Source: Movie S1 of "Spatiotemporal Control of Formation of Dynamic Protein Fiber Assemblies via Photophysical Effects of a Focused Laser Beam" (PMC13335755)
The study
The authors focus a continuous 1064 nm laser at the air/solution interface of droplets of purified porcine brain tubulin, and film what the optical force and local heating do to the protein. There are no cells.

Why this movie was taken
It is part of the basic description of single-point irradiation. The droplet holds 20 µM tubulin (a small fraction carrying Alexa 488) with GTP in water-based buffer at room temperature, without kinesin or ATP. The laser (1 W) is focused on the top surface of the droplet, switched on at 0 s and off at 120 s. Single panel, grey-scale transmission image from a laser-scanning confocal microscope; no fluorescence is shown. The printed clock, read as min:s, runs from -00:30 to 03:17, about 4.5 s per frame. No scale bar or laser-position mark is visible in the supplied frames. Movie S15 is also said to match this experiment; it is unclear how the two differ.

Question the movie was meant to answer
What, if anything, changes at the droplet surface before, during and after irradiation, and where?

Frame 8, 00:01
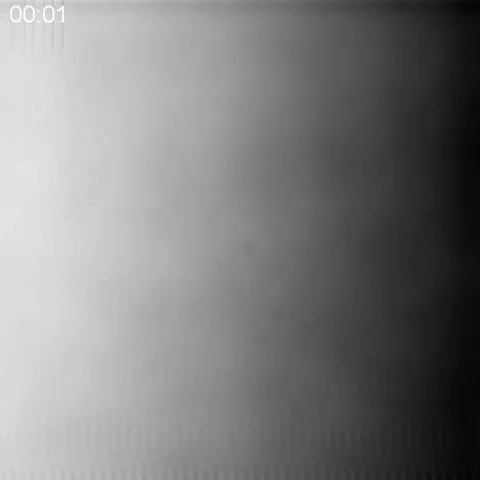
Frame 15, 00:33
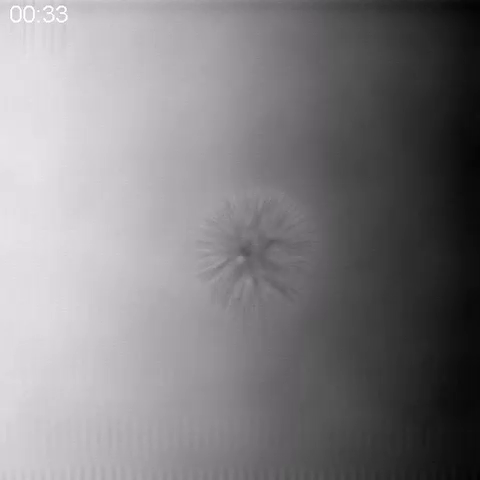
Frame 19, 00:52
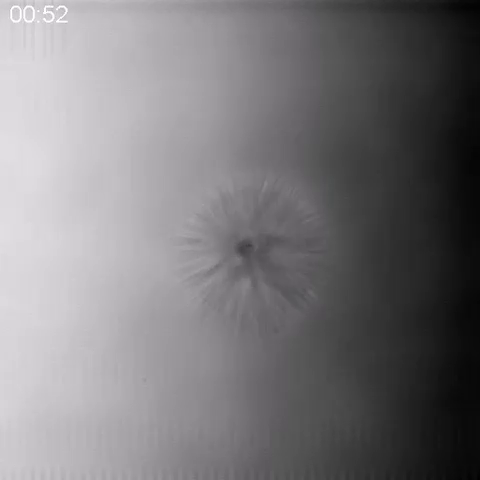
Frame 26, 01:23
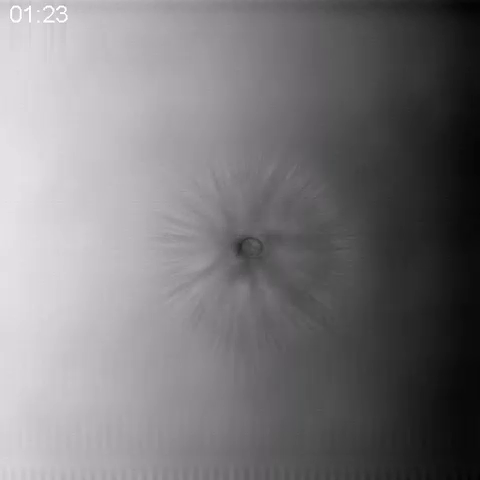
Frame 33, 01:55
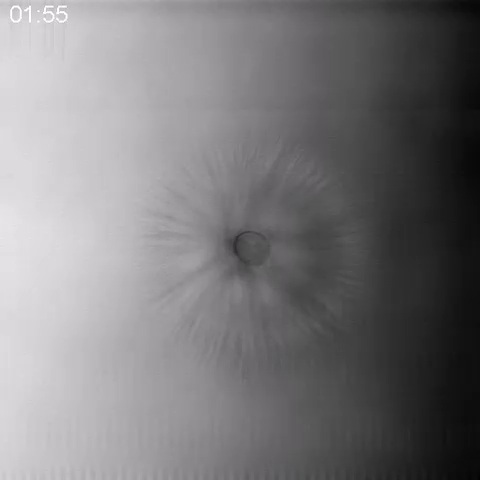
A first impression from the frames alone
Growth extrapolates back to about switch-on, with no resolvable nucleation lag. Seen: diameters read by eye from the contact sheets, squared, rise nearly in a straight line with time. The early points (00:06 to 00:24) extrapolate to about 1 s after switch-on. Established: spontaneous microtubule assembly from dimers normally has a nucleation lag, then elongation. Inference: lag-free, area-linear growth looks more like transport-limited accretion, or consolidation of an adsorbed tubulin film, than assembly awaiting nuclei. The companion fluorescence in the notes is nearly even across the disc, so area may track protein mass, with new sheet added at near-constant thickness. Pre-existing seeds in the film could also remove the lag. The 4.5 s interval limits the test.

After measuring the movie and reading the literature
Tubulin rosette spreads steadily from laser switch-on
In one filmed event a disc of tubulin fibres is visible within two seconds of the laser's clock zero and its area then grows almost in proportion to time, a curve the authors already plot; why it starts so fast and what limits its spread are untested.

First the limits: no file tests the cause. There is no seed, oligomer, film-bleaching or fast-imaging experiment, and the prompt start rests on one event.

In that event, transmission shows nothing before switch-on, a faint spot at 1.8 s and a clear disc at 6.3 s. Simultaneous fluorescence agrees. Half-maximum area rises almost straight from 311 px to 31,638 px at 120 s; early points extrapolate to 1.2+-0.6 s and the exponent is 0.96. A separate crossed-Nicols run is also near-linear with relative thresholds, exponents 0.87-1.16. So linearity holds in 2 of 2 events at 20 uM. The 1 s intercept is softer: fixed thresholds give up to 6 s in fluorescence and 11-14 s in crossed Nicols, where nothing is detectable at 1.8 s.

The finding is in the paper. Fig. S1 plots mean area against time for this experiment, and the text says the aggregate forms 'immediately... within seconds'.

The interpretation is partly supported. Area proportional to time means a decelerating front, which does not suit fibres elongating from the centre at constant speed and suits spreading limited by supply of protein or heat. But absence of a visible lag at 4.5 s sampling does not show that nuclei are unnecessary. Constant thickness is contradicted: birefringence brightness rises from 5 to 242 grey levels. I first read the growth as mostly at the rim; a test with a synthetic control went against that. Spokes move outward at roughly a third to four fifths of the edge's fractional expansion, though radial streaks constrain this weakly.

Weaker drive brings late starts. At 0.2 uM transmission shows nothing at 8 s and a distinct spot at 10 s, in one event. At 0.3-0.5 W spots come later, and in 85% D2O area curves upward. This goes part way to the reader's own refutation test. Waiting for nuclei, filling the trap to a threshold and slow warming (10-15 s to level) would look alike. Delay to a threshold is already reported for trapped apoferritin; evaporating-droplet microtubule spherulites start after 10 min and grow linearly in diameter.

Best account, 0.5: nucleation within one or two frames at a hot, crowded focus, then supply-limited spreading. A pre-adsorbed film (0.2) or existing or denatured nuclei (0.2) remain open. The kinetics are real and already plotted; what remains is a late start at 0.2 uM, seen once with an unverified clock zero.

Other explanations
(1) Consolidation of a pre-adsorbed interfacial film, 0.2. For: prompt start; authors invoke interfacial clusters. Untested: clipped black level hides any film or depletion ring. 
(2) Pre-existing seeds, oligomers or heat-denatured protein as nuclei, 0.2. For: prompt start; authors suggest partial denaturation at the focus; amorphous material in TEM. Untested. 
(3) A nucleation lag of many seconds at 20 uM and 1 W: under 0.05, since material is present at 1.8 s (1 event); a lag below about 2 s is not excluded. In weaker-drive conditions starts are late: 0.2 uM at 10 s; 0.5 W a dot at 30 s, 0.3 W by about 120-240 s; 85% D2O area log slope 1.8, later points extrapolating to about 77 s. These fit nucleation, filling the trap to a threshold, or slow warming: area-mean temperature at 0.1 W takes roughly 10-15 s to level. They cannot be separated here. 
(4) Artefact, 0.05: the same onset is in fluorescence and the unfiltered S15, but clock zero is not verifiable.

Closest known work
Nearest: PMC13335755 (source, opened): same experiment, prompt onset stated and area-time curve plotted. Left as new: only the explicit exponent and the unremarked 10 s start at 0.2 uM (one event). 
PMC12569677 (opened at passages): trapped apoferritin; concentration rises from laser-on and amyloid starts after 40-67 min near a threshold concentration. Same: accumulate then nucleate. Differs: protein, D2O, minutes. This already covers the idea behind a concentration-set delay. 
PMC7147791 (opened at passages): microtubule spherulites in evaporating 180 uM tubulin; pattern after 10 min, diameter about 0.6 um/s and linear. Same: radial Maltese-cross aggregates. Differs: delay, no laser, diameter-linear. 
PMC7338055 (opened at passages): spontaneous nucleation needs about 8 dimers; background. 
PMC9464242 (not opened, abstract only): nanoparticle assembly outside the focus at an interface.

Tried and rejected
Rim-accretion claim from the first report: withdrawn after the spoke-shift test with synthetic control. Transmission-only edge fits: failed on faint frames. Integrated fluorescence as mass: per-pixel peak jumps 65, 38, 40, 57, 70, 94, 124, 115 between frames, so gain, focus or display cannot be separated from protein. Constant thickness: contradicted. S2 and S15 as replicates: same event. Searches found no other paper on the area-time law of laser-trapped tubulin; the search covers titles and abstracts only.

